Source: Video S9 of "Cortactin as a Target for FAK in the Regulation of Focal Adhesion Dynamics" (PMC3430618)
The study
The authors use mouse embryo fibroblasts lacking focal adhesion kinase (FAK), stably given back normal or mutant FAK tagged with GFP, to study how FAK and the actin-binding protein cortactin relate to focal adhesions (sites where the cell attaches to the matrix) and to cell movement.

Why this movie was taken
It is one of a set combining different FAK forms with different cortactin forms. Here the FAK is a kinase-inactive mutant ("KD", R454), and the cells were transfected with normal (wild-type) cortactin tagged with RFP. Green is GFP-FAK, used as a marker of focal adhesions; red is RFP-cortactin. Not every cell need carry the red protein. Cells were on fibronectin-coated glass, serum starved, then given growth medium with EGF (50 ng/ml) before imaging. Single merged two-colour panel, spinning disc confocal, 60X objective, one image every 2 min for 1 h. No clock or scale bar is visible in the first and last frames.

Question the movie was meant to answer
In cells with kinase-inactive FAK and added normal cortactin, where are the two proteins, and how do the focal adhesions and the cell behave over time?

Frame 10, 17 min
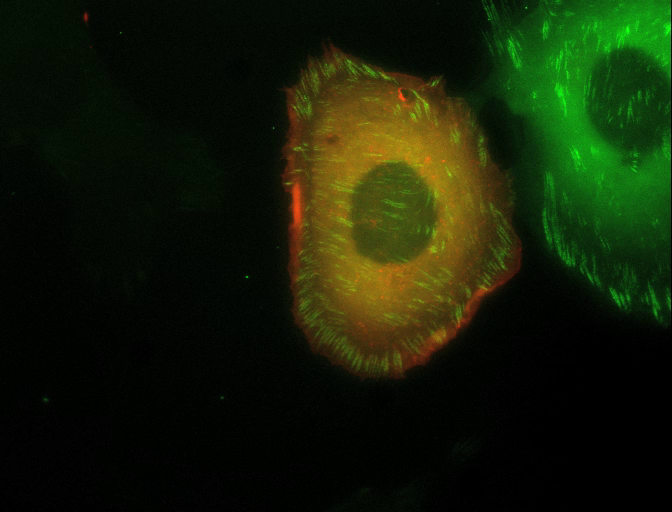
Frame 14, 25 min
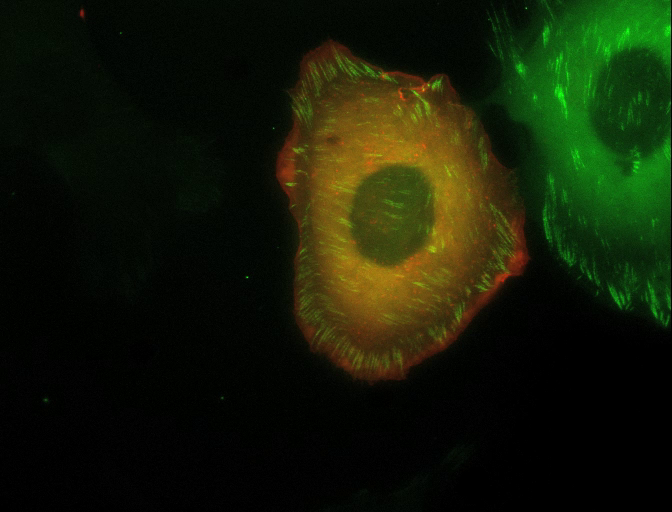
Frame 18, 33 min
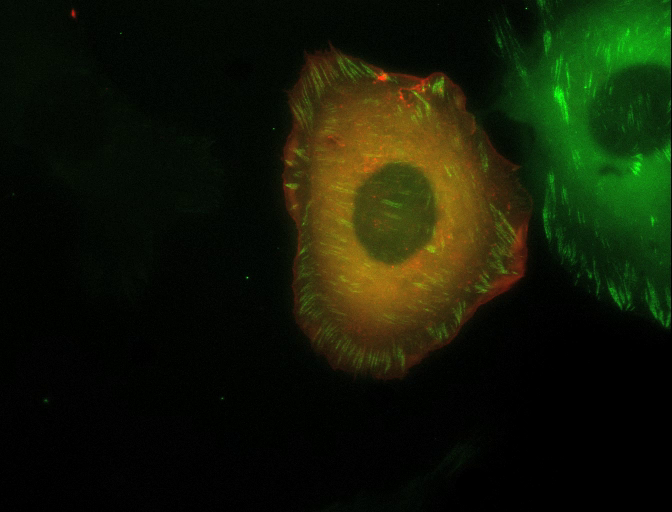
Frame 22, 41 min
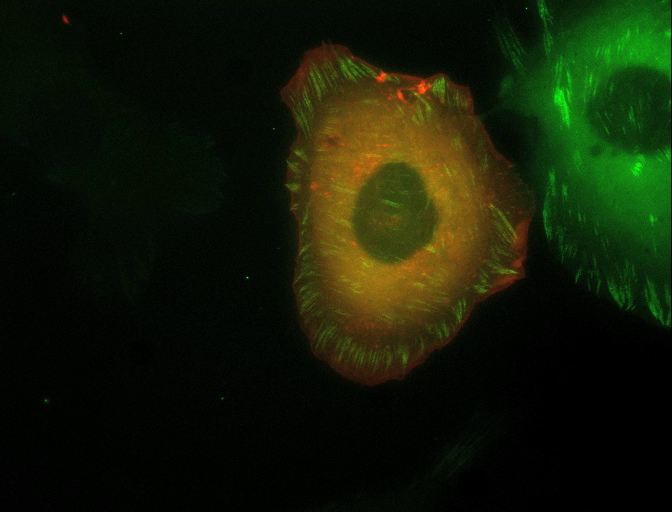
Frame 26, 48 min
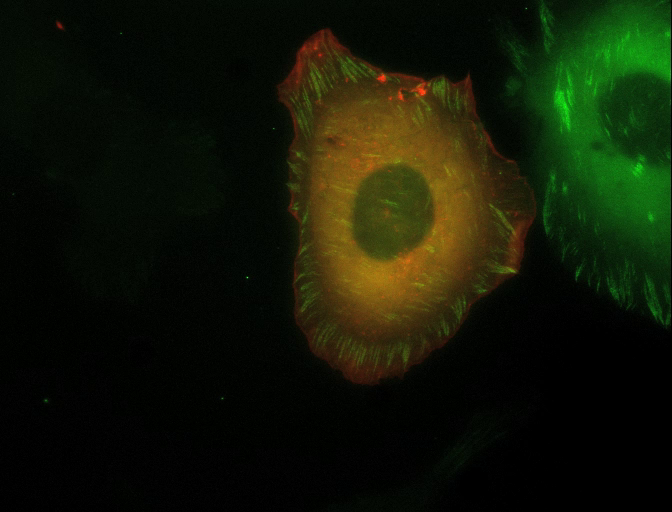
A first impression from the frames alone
A ladder of short FAK-positive bars appears where the hollow reaches the nucleus and stays for the rest of the hour. Seen: at 14 min, when the hollow reaches the nuclear rim, a stack of short, parallel FAK bars is visible there. It was not distinct at 12 min. Its bars lie across the direction of most adhesions under that nucleus. It stays nearly fixed while the nucleus moves, and becomes one of the brighter interior structures by 41-60 min. Inference: either the hollow displaces cytoplasmic haze and reveals existing adhesions, as the nucleus does, or adhesions assemble or strengthen there under local load from vesicle and nucleus. Persistence after the hollow moved aside favours more than simple unmasking. The notes do not describe it.

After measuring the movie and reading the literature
Existing adhesion patch becomes striped and grows
In one cell, an attachment site that was already there before a dark hollow drifted over it looks striped once the haze above it thins, and later grows modestly; whether the hollow has anything to do with that growth is untested.

What cannot be settled comes first: this is one ladder in one cell, without depth information, and whether the hollow causes anything is untested. In the movie a dark hollow travels inward through a green-only cell with kinase-inactive FAK and meets the nuclear rim at about 14 min, where the first reader saw a ladder of FAK bars appear.

The ladder is real but does not appear from nothing. From the first frame the spot holds a near-vertical adhesion streak. Just before the hollow reaches it, the streak has lumps at y=154, 161, 165 and 168; under the hollow the bars sit at 154, 161, 165 and 169. FAK excess does not rise on arrival: about 4000 in frames 6-7, about 2400 in frames 8-10, while local haze falls from 150 to 102 between frames 6 and 10. The sudden visibility is mostly unmasking.

It is not only unmasking. Signal rises from frame 13, and the bars widen and fuse into a patch by 48-60 min. The size of the gain depends on method: 2-2.5x in a fixed box, 1.2-1.9x in a window on the old streak. A tight mask gives 1.31x and then 0.39x as the patch shifts off it. Of 15 adhesion windows in this cell it is the strongest grower, and most fade. That counts against calling the growth wholly ordinary.

Cause is another matter. The hollow covers two adhesion sites; one grew and the other fell to a fifth. Two of 13 uncovered sites also rose, by 1.27x and 1.38x, but less, and not to the end. In Video S10, same mutant, a cluster beside the nucleus is cross-barred from the first frame with no hollow seen, and grows before condensing. Stripes therefore do not need a hollow. S1 gave no support: its perinuclear patch lost signal. Hollow and nuclear rim arrive almost together, so they cannot be separated, and none of five other movies showed a comparable crossing in sampled frames.

The paper uses this movie for peripheral cortactin and adhesion lifetime; Figs 2, 6, 8, 9 and S1 do not show the event. The nearest paper opened, PMC5694213, shows central adhesions growing over about an hour after Rho-kinase reactivation. What remains new is a single coincidence.

Best account: existing adhesion, unmasked, then modest growth unrelated to the hollow (about 70%). A load effect stays possible (about 15%). TIRF with repeated crossings and uncrossed interior controls would decide.

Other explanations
1. Load from the hollow or nucleus makes this adhesion reorganise and strengthen (about 15%). For: shape change within one 2-min frame of arrival; growth from about 10 min later; strongest grower, 1 of 15. Against: 1 of 2 covered sites grew, the other faded to 0.2; growth continues after the hollow has left; hollow and nuclear rim arrive almost together; stripes exist in S10 without a hollow.
2. Pure unmasking, with no real growth (about 7%). For: no rise at frames 8-10; gain only 1.23x late in the finest filter. Against: bars widen, and signal stays high after local haze recovers (background 137 at frame 20).
3. FAK-rich folds or tubules from the shrinking hollow, above the basal plane (about 5%). For: hollow shrinks and changes shape beside the bars, frames 10-17. Against: bars sit on the older streak and outlast the hollow. Not excluded, since no z data.
4. Optical distortion by the hollow (about 2%). Against: bars persist after it moves away.
5. Drift, focus, compression or display artefact (about 1%). Against: other adhesions do not change the same way.

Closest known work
PMC5694213 (opened at keyword passages), nearest: small central adhesions in FAK-null fibroblasts given FAK grow in size and number over about an hour when Rho-kinase is reactivated (TIRF). Same: FAK-marked central adhesions growing. Differs: drug washout, wild-type FAK, no vesicle, no cross-bars. Left as new: only the coincidence, in one event, of a hollow and nuclear rim arriving as a streak resolves into bars. PMC3430618 (source, opened): long-lived adhesions with kinase-inactive FAK; nothing on this event. Not opened, search listing only: PMC3136503, adhesions change size and position by TIRF; PMC11217342, microtubule-driven sliding after a local force rise; PMC8590015, macropinosomes move inward through actin. No listing in six searches described a macropinosome reshaping an adhesion.

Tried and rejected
Ladder as a new structure: rejected, streak present from frame 1. Global brightness or focus change: rejected, most sites fade. Hollow as a sufficient cause of growth: the other covered site faded. Tight-mask count over 38 objects: 0 of 38 passed 1.5x, the ladder included (1.31x, second of 38), since moving patches leave their masks and some objects merge; reported as a measurement against strong growth. A check's overlapping tiles overcount sites; a check's 15 windows replace them, though some may overlap. The hollow path was hand-seeded and refined to the darkest point. Automatic cross-width in a check was unreliable beside the hollow and is not used. S1 as a quantitative repeat: rejected. A check failed on an import, a check returned nothing; rerun as checks. S6, S11, S12 seen only as sampled sheets. TIRF, z-stacks, vesicle dye and repeated crossings cannot be run here.

